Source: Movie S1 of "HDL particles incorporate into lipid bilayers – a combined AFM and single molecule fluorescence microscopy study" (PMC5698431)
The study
The authors use high-speed atomic force microscopy (AFM), fluorescence correlation spectroscopy and combined force and single molecule fluorescence microscopy to study how high density lipoprotein (HDL) particles interact with synthetic lipid membranes. No cells are filmed.

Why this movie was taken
It looks at single native HDL particles, isolated from the plasma of healthy human volunteers, added to a fluid DOPC lipid bilayer supported on mica. It is a high-speed AFM recording in tapping mode, in buffer at room temperature, with no fluorescent label. It is one square panel with black side bars. The colour scale is not given; in such images brown to yellow-white normally reports surface height, lighter being higher. The scan size is 100 x 100 nm and each scan took 90.8 ms. No clock or scale bar is visible in the frames seen. The first frame is very dark, possibly a fade-in. The file holds many repeated frames (about 427 distinct of 913), so playback is not a reliable clock.

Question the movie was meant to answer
How do individual HDL particles behave over time on a supported lipid bilayer?

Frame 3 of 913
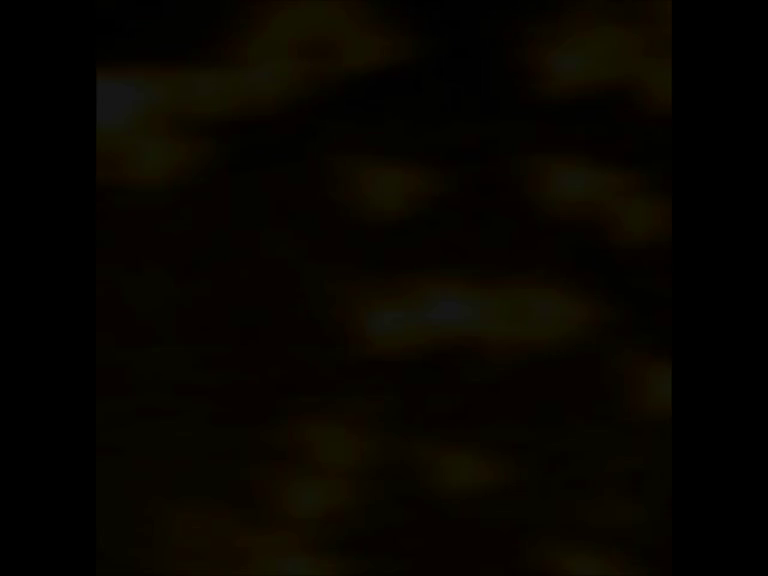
High density lipoprotein (HDL) particles are already sitting on the fluid DOPC bilayer, some singly and some crowded together. From other work, each particle is roughly 7 to 12 nm across, with a core of cholesteryl esters and triglycerides under a phospholipid and cholesterol monolayer, belted by amphipathic helices of apolipoprotein A-I. In the body HDL collects cholesterol from cells and delivers lipid to the liver and steroid-making tissues, classically through the receptor SR-BI. This bilayer contains no receptor, so the experiment asks what the particle and the lipid do on their own: whether HDL only rests on the surface, diffuses, detaches, or inserts and exchanges lipid.

Several isolated particles stand above the membrane as rounded bumps about 13 to 15 nm wide, fitting single HDL broadened by the tip. Others touch in pairs, and a ridge about 40 nm long with several peaks near the centre is probably a row of adjoining particles, though movement during the scan could also smear one. Near one edge, particles or merged material surround a lower spot. The lower surface between them is presumably bilayer. One dim fade-in frame cannot give reliable heights, so insertion, mobility and fusion remain open.

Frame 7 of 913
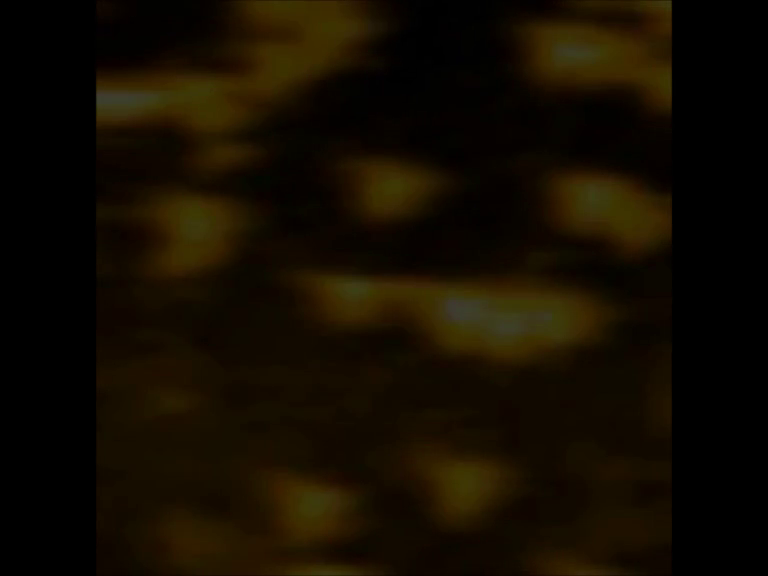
HDL particles on this bilayer behave as two groups: most hold their place, while a few hop or disappear within a few scans. The isolated particle above the central ridge, the pair beside it and two single particles below barely shift, whereas a particle near the crowded edge moves about 14 nm. The ridge first loses its end particle, a broken outline appears beside the isolated neighbour, and then a particle sits near the ridge end again. This may be one particle wandering out and back, its outline sliced because it moved while being scanned, and it supports the ridge being a row of separate HDL. Two other particles vanish, by detaching or leaving the field.

DOPC lipids typically diffuse at around a square micrometre per second or more, so particles moving that freely would cross this field within one scan. The stationary ones are therefore probably held, perhaps by partial insertion, crowding or contact with the mica. Tip pushing could also cause the hops.

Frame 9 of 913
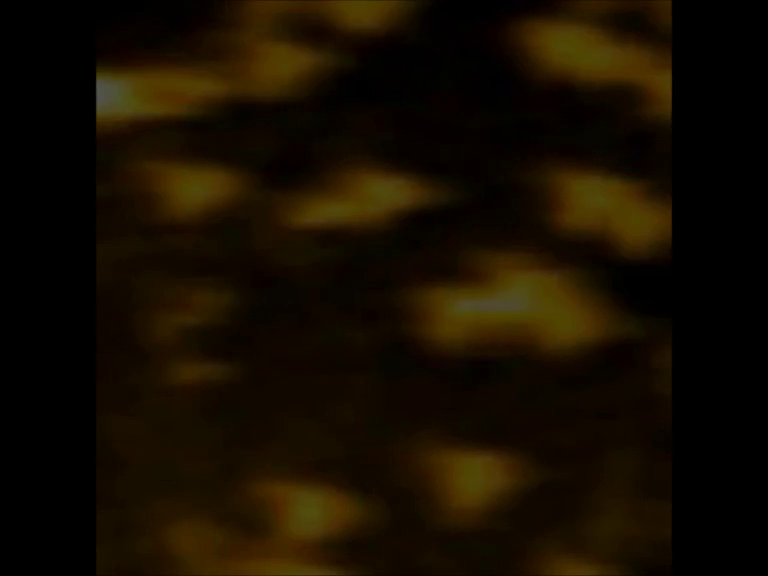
HDL particles keep trading places while remaining distinct, which suggests that they touch without fusing. The particle at the end of the central ridge leaves again, and a low, slanted shoulder appears beside the isolated neighbour about 14 nm away. This repeats the earlier excursion and is best explained by one HDL shuttling between two neighbours, although identical particles cannot be told apart. The rest of the ridge stays put, as do the pair and the two lower singles.

The particle on the left shifts about 6 nm toward the crowded edge and looks rounder, while thin, broken traces appear below it. These are probably a loosely held particle moving during the scan. In the crowd, the band splits into separate bumps, arguing against merged material there.

If these are consecutive scans, a 14 nm step implies mobility far below that of free DOPC, so the wanderer probably pauses at weak contacts. Tip pushing remains possible.

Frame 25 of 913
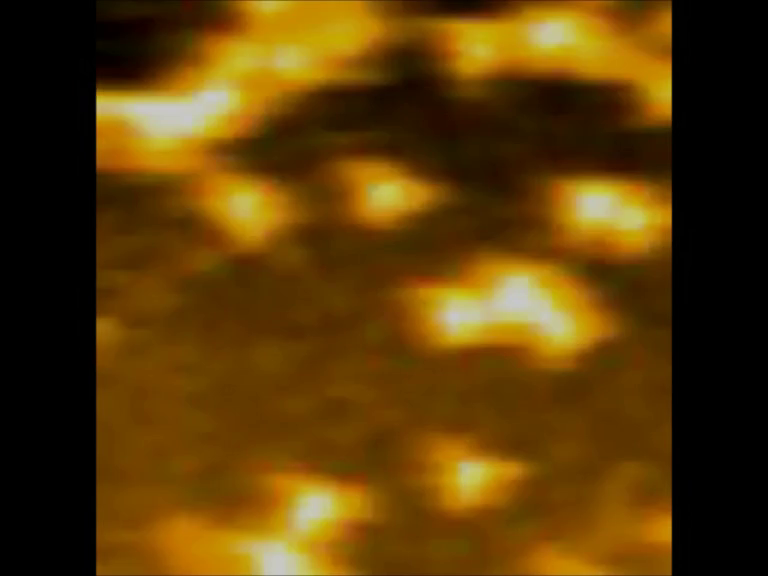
Held HDL particles remain distinct, while a loosely held minority keeps moving. The central ridge now resolves as a bent row of three peaks about 9 to 11 nm apart, roughly one HDL diameter, so three particles touch without visible merging. The middle one is briefly displaced by a few nanometres, then sits back in place. The former wanderer appears once more as a shoulder on the row, then at neither of its two stops, so it probably detached or left the field; steady shuttling now looks less likely.

The left particle jitters beside the crowd, then a particle appears about 13 nm farther out, probably after a hop, though exchange with a crowd member is possible. The pair's second member swings away and back, while the isolated particle and two lower singles hold.

The fade-in brightens particles and bilayer together, so it does not show HDL rising or inserting. Dark areas beside the crowd may reflect line levelling rather than bilayer holes.

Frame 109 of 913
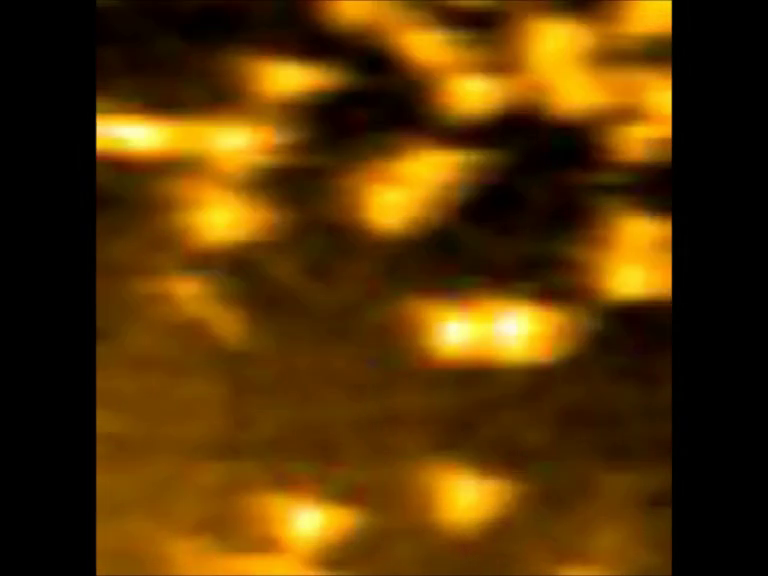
HDL particles keep rearranging by making and breaking contacts, around a few members that stay held. The three-particle row comes apart. One of the pair's particles first swings in to touch it, the row's far-end particle leaves its place, and the middle one moves several nanometres, bridges toward the pair, and ends up level with the first, about 10 nm away. Only the first particle keeps its site, so I overstated how firmly the whole row was held.

The isolated particle and two lower singles also hold, apart from a shared 2 to 3 nm shift that is probably drift. A visitor now leans on the isolated particle, others appear and vanish near the edges, and the crowd regroups as separate bumps.

Contacts that reverse this readily point to weak particle-to-particle attraction rather than fusion, while the held few are probably anchored through the bilayer or mica. Tip pushing could still drive some moves, and no lasting bilayer change shows insertion or lipid transfer.

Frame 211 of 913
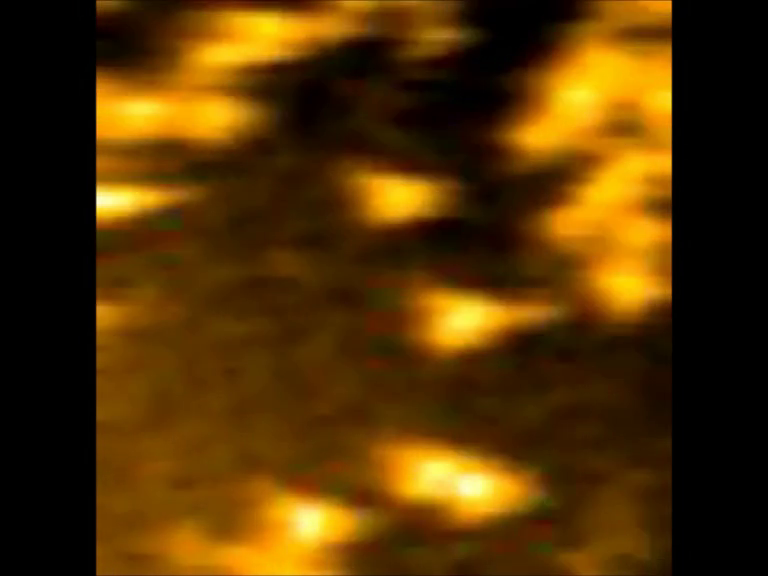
Loosely held HDL particles gather around four anchored ones as short-lived chains and clusters, then disperse. The isolated particle, the surviving member of the old row and the left-hand lower single keep their sites to within a few nanometres throughout, strengthening the case for local anchoring. The right-hand lower single mostly does too, but is displaced by about 7 nm for a scan inside a column and is back by the next ones. The row survivor first joins a chain leading into the crowd, then sits inside a cluster of about five. Soon afterwards, other particles string between the two lower singles with peaks about 9 to 15 nm apart, and later that column forms below the row survivor. Both arrangements disappear, leaving only one companion, about 7 nm from a lower single.

The anchors may act as temporary stops for diffusing neighbours, which stick by weak contacts and separate before lipid shells merge. Chance crowding or tip pushing could contribute. The crowd likewise regroups as strings of bumps, while the open bilayer shows no lasting rise or hole where particles have left, so lipid transfer remains unseen. The mid-interval brightening affects particles and bilayer together, so it is not growth.

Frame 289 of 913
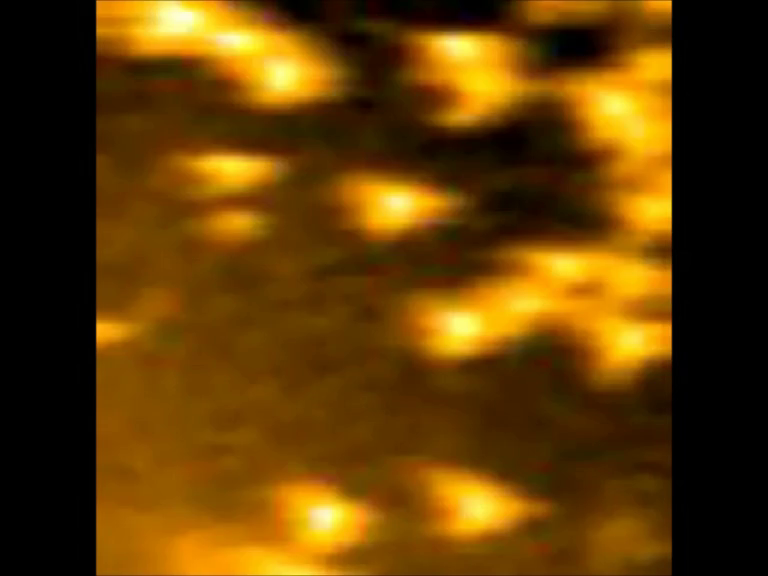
HDL particles keep using the four anchored members as temporary docking sites, forming chains that link and break without the particles losing their separate outlines. A chain first reaches the isolated particle from the far side, then curved, broken traces suggest it comes apart during scanning. The companion of one lower single, or successors at its site, stays 7 to 13 nm away while changing bearing, so contacts seem to pivot before breaking. A column of four peaks about 10 to 13 nm apart then links the row survivor to this single, disperses into a compact cluster at the survivor, and gives way to a chain into the crowd.

The isolated particle and row survivor hold within about 2 nm, but the companion's partner shifts 5 to 6 nm and partly returns. I would now call its anchor a loose tether rather than a fixed site. Weak contacts between apolipoprotein or lipid surfaces could explain the docking, though tip pushing may help. The open bilayer keeps no lasting mark, so lipid transfer remains untested here.

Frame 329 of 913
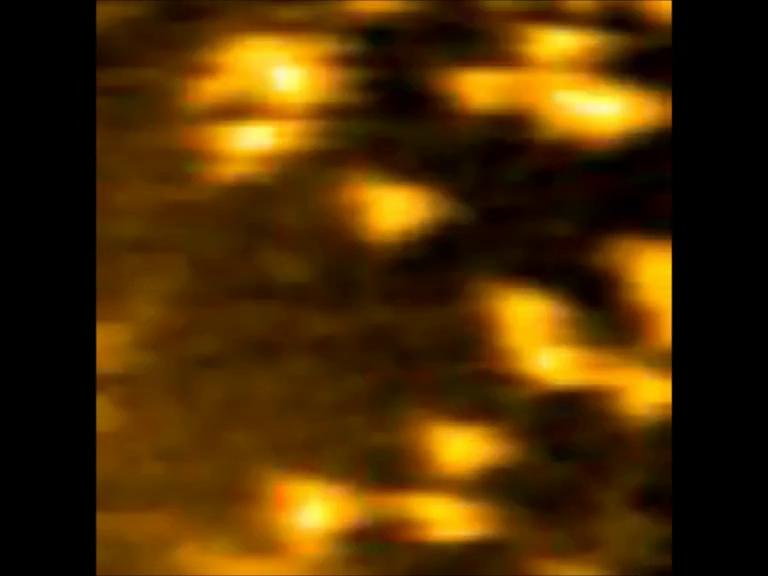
One of the four anchored HDL particles, the row survivor, now seems to lose its hold, so its long stay was probably a slow-breaking attachment rather than irreversible binding. Its chain into the crowd opens and closes several times while it keeps its site; by the last scan that site is empty, and the nearest crowd particle stands about 10 nm away. Either it stepped into the crowd or it desorbed while neighbours regrouped. I overstated its fixation earlier.

The vacated spot looks like ordinary bilayer, with no lasting hole or lipid patch, although small lipid exchange would be invisible here. The isolated particle holds within about 1 nm and the left-hand lower single within about 3 nm, ruling out drift. The other lower single gains a neighbour; the two remain distinct, but over the last few scans the single slips about 6 nm toward the left-hand one and they end about 12 nm apart, so this second anchor is loosening too. This fits weak, reversible contacts and uneven holding strength. Tip force could have helped free the survivor.

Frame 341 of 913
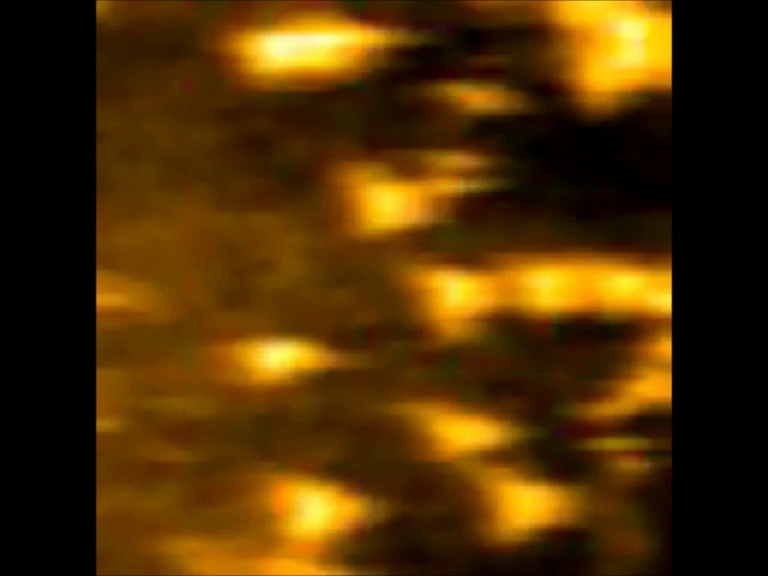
Weakly attached HDL particles keep linking and separating, and a second anchored place, the right-hand lower site, now stands empty. After one scan in which several particles crowd around it, a single particle remains about 10 nm nearer the crowd. Either the anchored particle was pushed or pulled off its site, or it left and only its companion stayed. The one that remains then touches another particle about 10 nm away, and the gap between their peaks grows to about 12 and then 16 nm while both keep distinct outlines. That suggests a surface contact breaking rather than fused lipid shells pulling apart, assuming it is the same neighbour.

The crowd straightens from a bent cluster into a row with peaks about 13 to 16 nm apart. Its end particle lies near the vacated row-survivor site, so a return now looks as possible as desorption. The isolated particle gains and loses a chain, yet it and the left-hand lower single stay within about 2 nm.

A particle also appears on open bilayer, about 18 nm inward from one last seen near the edge. It probably hopped there or arrived from solution, so crowding is not required for landing. Tip pushing remains possible.

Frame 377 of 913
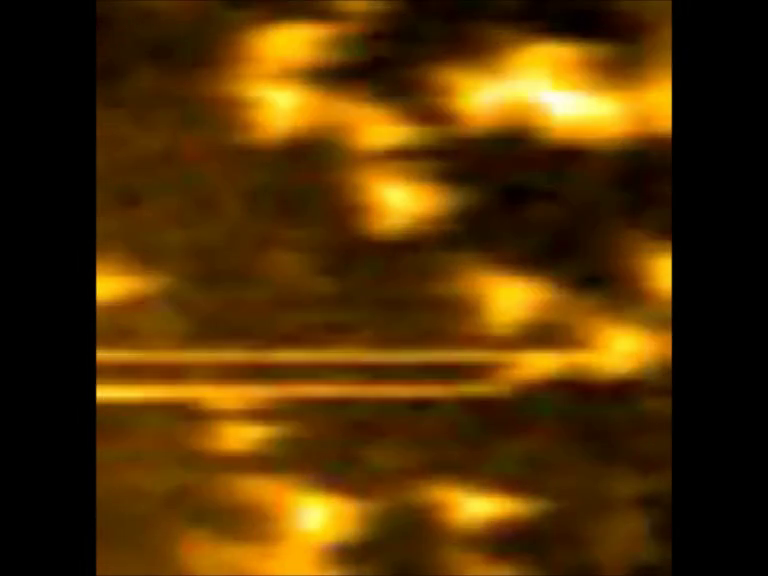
An HDL particle now returns to a place that had been vacated, which suggests that the spot on the bilayer or mica, and not only the particle, does the holding. The particle that stood about 10 nm from the empty right-hand lower site keeps that stand-off position for about ten scans while its partner moves away and leaves. It then appears on the old site, swings off it and back over a few scans, and settles within about 4 nm of it until the end, unless a different particle took over. Only the isolated particle and left-hand lower single have never left their sites, within 2 to 3 nm, so I was wrong to treat all four as lasting anchors.

The straight row breaks up, emptying the old survivor's site again. One remaining member stands alone about 13 nm from that site, jittering by 2 to 5 nm, and steps about 5 nm toward it only in the last scans, so pausing needs no neighbour. A visitor from the open bilayer touches the isolated particle, works round to its other side and leaves without merging, and later a chain approaches from the far side.

The two long lines in the last scan are probably tip instability or a dragged particle, not an HDL fibre, so some tip influence stays plausible.

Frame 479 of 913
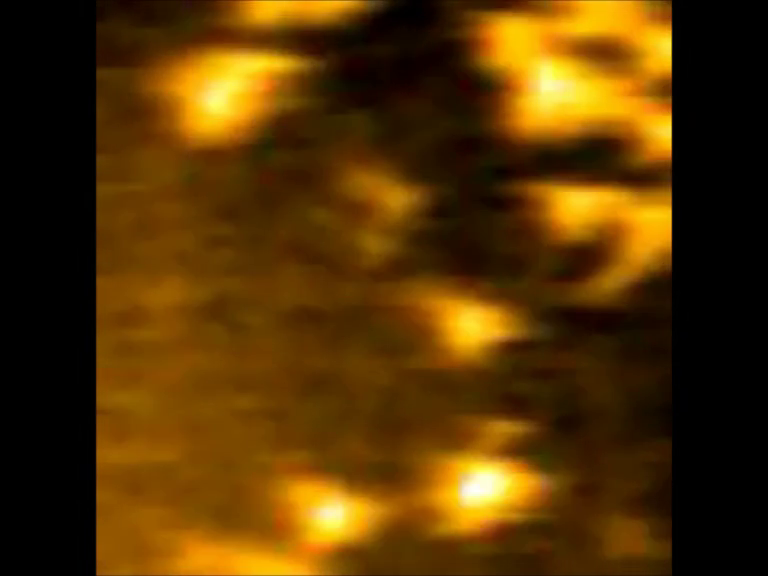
The isolated HDL particle suddenly loses height without leaving its site, the first hint here that a particle has partly inserted into the bilayer or shed lipid. Early on, a chain from the crowd docks on it and lets go, and it stays at full height. Later, while it stands alone with its nearest neighbours about 25 nm away, its contrast above the bilayer falls by about 40 per cent from one scan to the next, yet its centre stays within about 2 nm. It then stays low and slim for the rest of the interval. A crowd arm swings toward it only afterwards, so contact did not cause the change. The left-hand lower particle keeps its height across that step, which argues against a blunted tip. Insertion, collapse, loss of the upper part, or swapping for a smaller particle would all look like this; uncalibrated height cannot choose between them.

The right-hand lower site empties twice, with a particle standing up to about 20 nm away, and refills each time within about 3 nm, by return or replacement. Nearer the crowd, two particles stay about 9 to 11 nm apart with a waist between them while the pair turns; at the end one particle stands within 2 nm of the row survivor's old site. Places seem to be reused. The left-hand lower particle shifts about 3 nm. The crowd links into a band and splits, which still favours weak contacts over fusion.

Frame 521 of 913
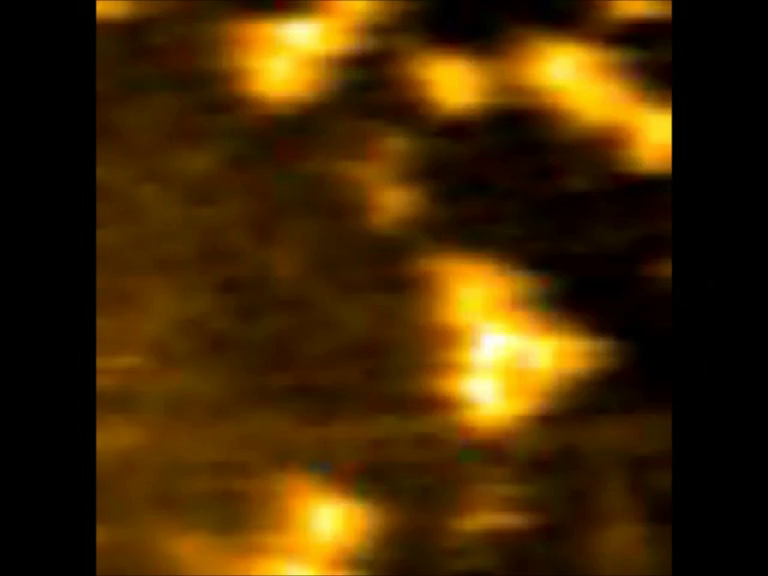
The lowered HDL particle keeps its site and its new level, which makes a stable change such as partial insertion or lipid loss more likely than a passing visitor. A low feature about 8 to 12 nm across sits where the isolated particle stood in every scan, within about 2 nm, with no further fall in contrast. Whatever happened was a single step rather than a slow drain. Fixed protein or lipid residue, or a smaller HDL particle, could look the same, and lipid transfer is not measured here.

Elsewhere, weak contacts still form and turn. The central particle, standing at the row survivor's old site for most of the interval, gains a partner about 12 nm away, which swings around it and stretches to about 17 nm. A compact cluster with several peaks roughly 8 nm apart then replaces them. The right-hand lower particle's site empties in the same scan, leaving faint traces, so it probably hopped about 18 nm into that cluster. The left-hand lower particle holds within about 2 nm beside a neighbour. The crowd again links and splits, favouring reversible contact over fusion, with tip pushing possible.

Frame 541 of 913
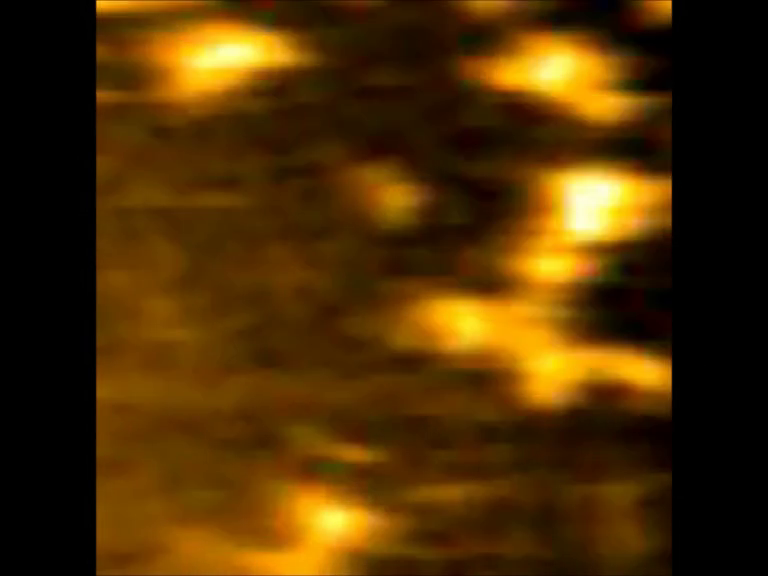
The low feature near the former isolated particle's site stays at the same spot in every scan, within about 2 to 3 nm, and neither grows nor spreads while its neighbours move. That fits a partly inserted or lipid-depleted HDL, but its constancy gives no sign of continuing lipid transfer, and fixed residue or a small HDL would look the same.

Around it, contacts are still being remade. The compact cluster opens into an arc, then settles for a few scans as three lobes about 13 to 18 nm apart. A chain links it to particles at the edge, and in the last scan it breaks up and regroups, with an unusually high particle about 14 nm wide closer inward. This is probably the edge particle after a 10 nm move, perhaps overlapping a neighbour; one scan cannot show fusion.

The left-hand lower particle holds on the whole, apart from one brief apparent shift of about 6 nm as its neighbour swings around it. The right-hand lower site stays empty of a full-height particle, with only faint traces passing through. It has refilled after gaps this long before, so the vacancy need not be permanent.

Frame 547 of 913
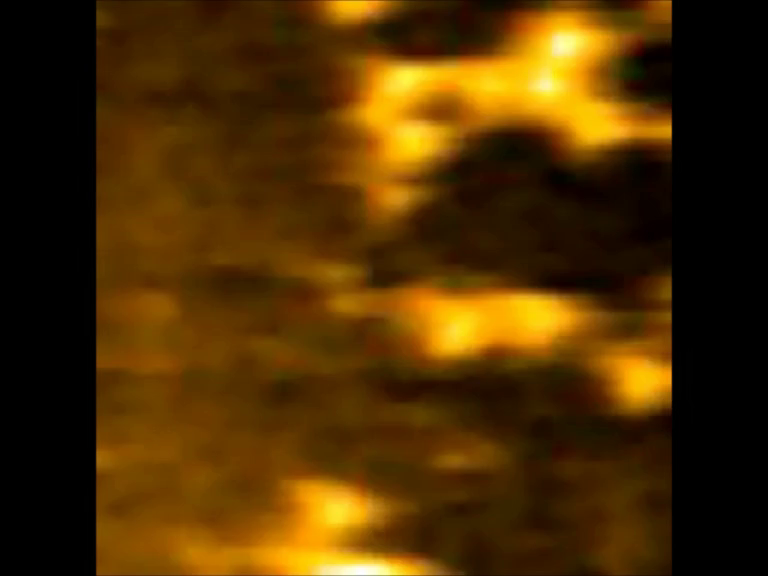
The unusually high HDL feature proves transient, which argues against fusion. In the next scan it is an ordinary-height, elongated body about 19 nm long, then a single particle stands near its site with broken traces below. Two particles probably overlapped briefly and separated, though a scan error could also have raised it. That patch is then cleared to plain bilayer, perhaps because one member joined the chain above.

The particle that had stood alone near the upper left shifts about 9 nm and then vanishes, while another appears about 30 nm away beside the low feature; this may be a long hop or a different arrival. The low feature keeps its site within about 3 nm and now ends a chain whose nearest peak is about 10 nm away. It stays low despite the contact, so whatever holds it still allows docking.

The three-particle row lower down opens at one link, with peaks about 18 to 21 nm apart, while the other pair stays joined. The left-hand lower particle holds within about 2 nm. Tip pushing remains possible.

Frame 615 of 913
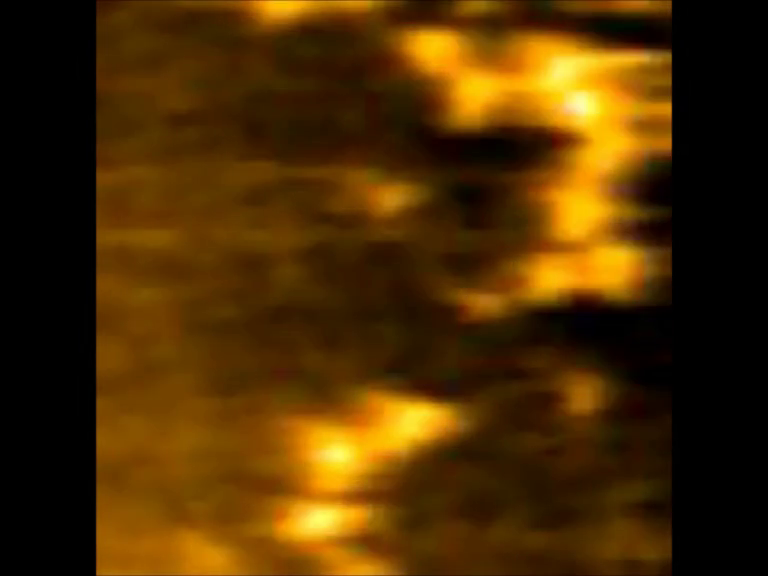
Two places keep holding a particle through most of this interval: the low feature, and the row survivor's old site, where a full-height HDL stays put while its partner swings. The chain that had docked on the low feature withdraws within a few scans, yet the feature stays within about 2 nm and equally low, alone afterwards. Partial insertion or residue still fits, but faint features of similar height appear briefly at other sites, one apparently moving about 7 nm across open bilayer, so a small HDL is also credible. The inner member of the central pair stays within about 2 nm of the survivor's site for some 17 scans, so a fixed site needs no loss of height. Then the pair separates and it leaves.

The left-hand lower particle steps about 6 nm sideways early on and holds that new spot until a passing newcomer joins it through an arc. By the final scan its site lies between two particles, so it probably moved or was replaced; drift is excluded because the low feature did not move. I should no longer call it firmly anchored. The right-hand lower site refills for a scan or a few, then empties again.

The crowd splits and later sends out a branching arm of distinct particles. Weak contacts and reusable holding spots explain this better than fusion, with tip pushing possible.

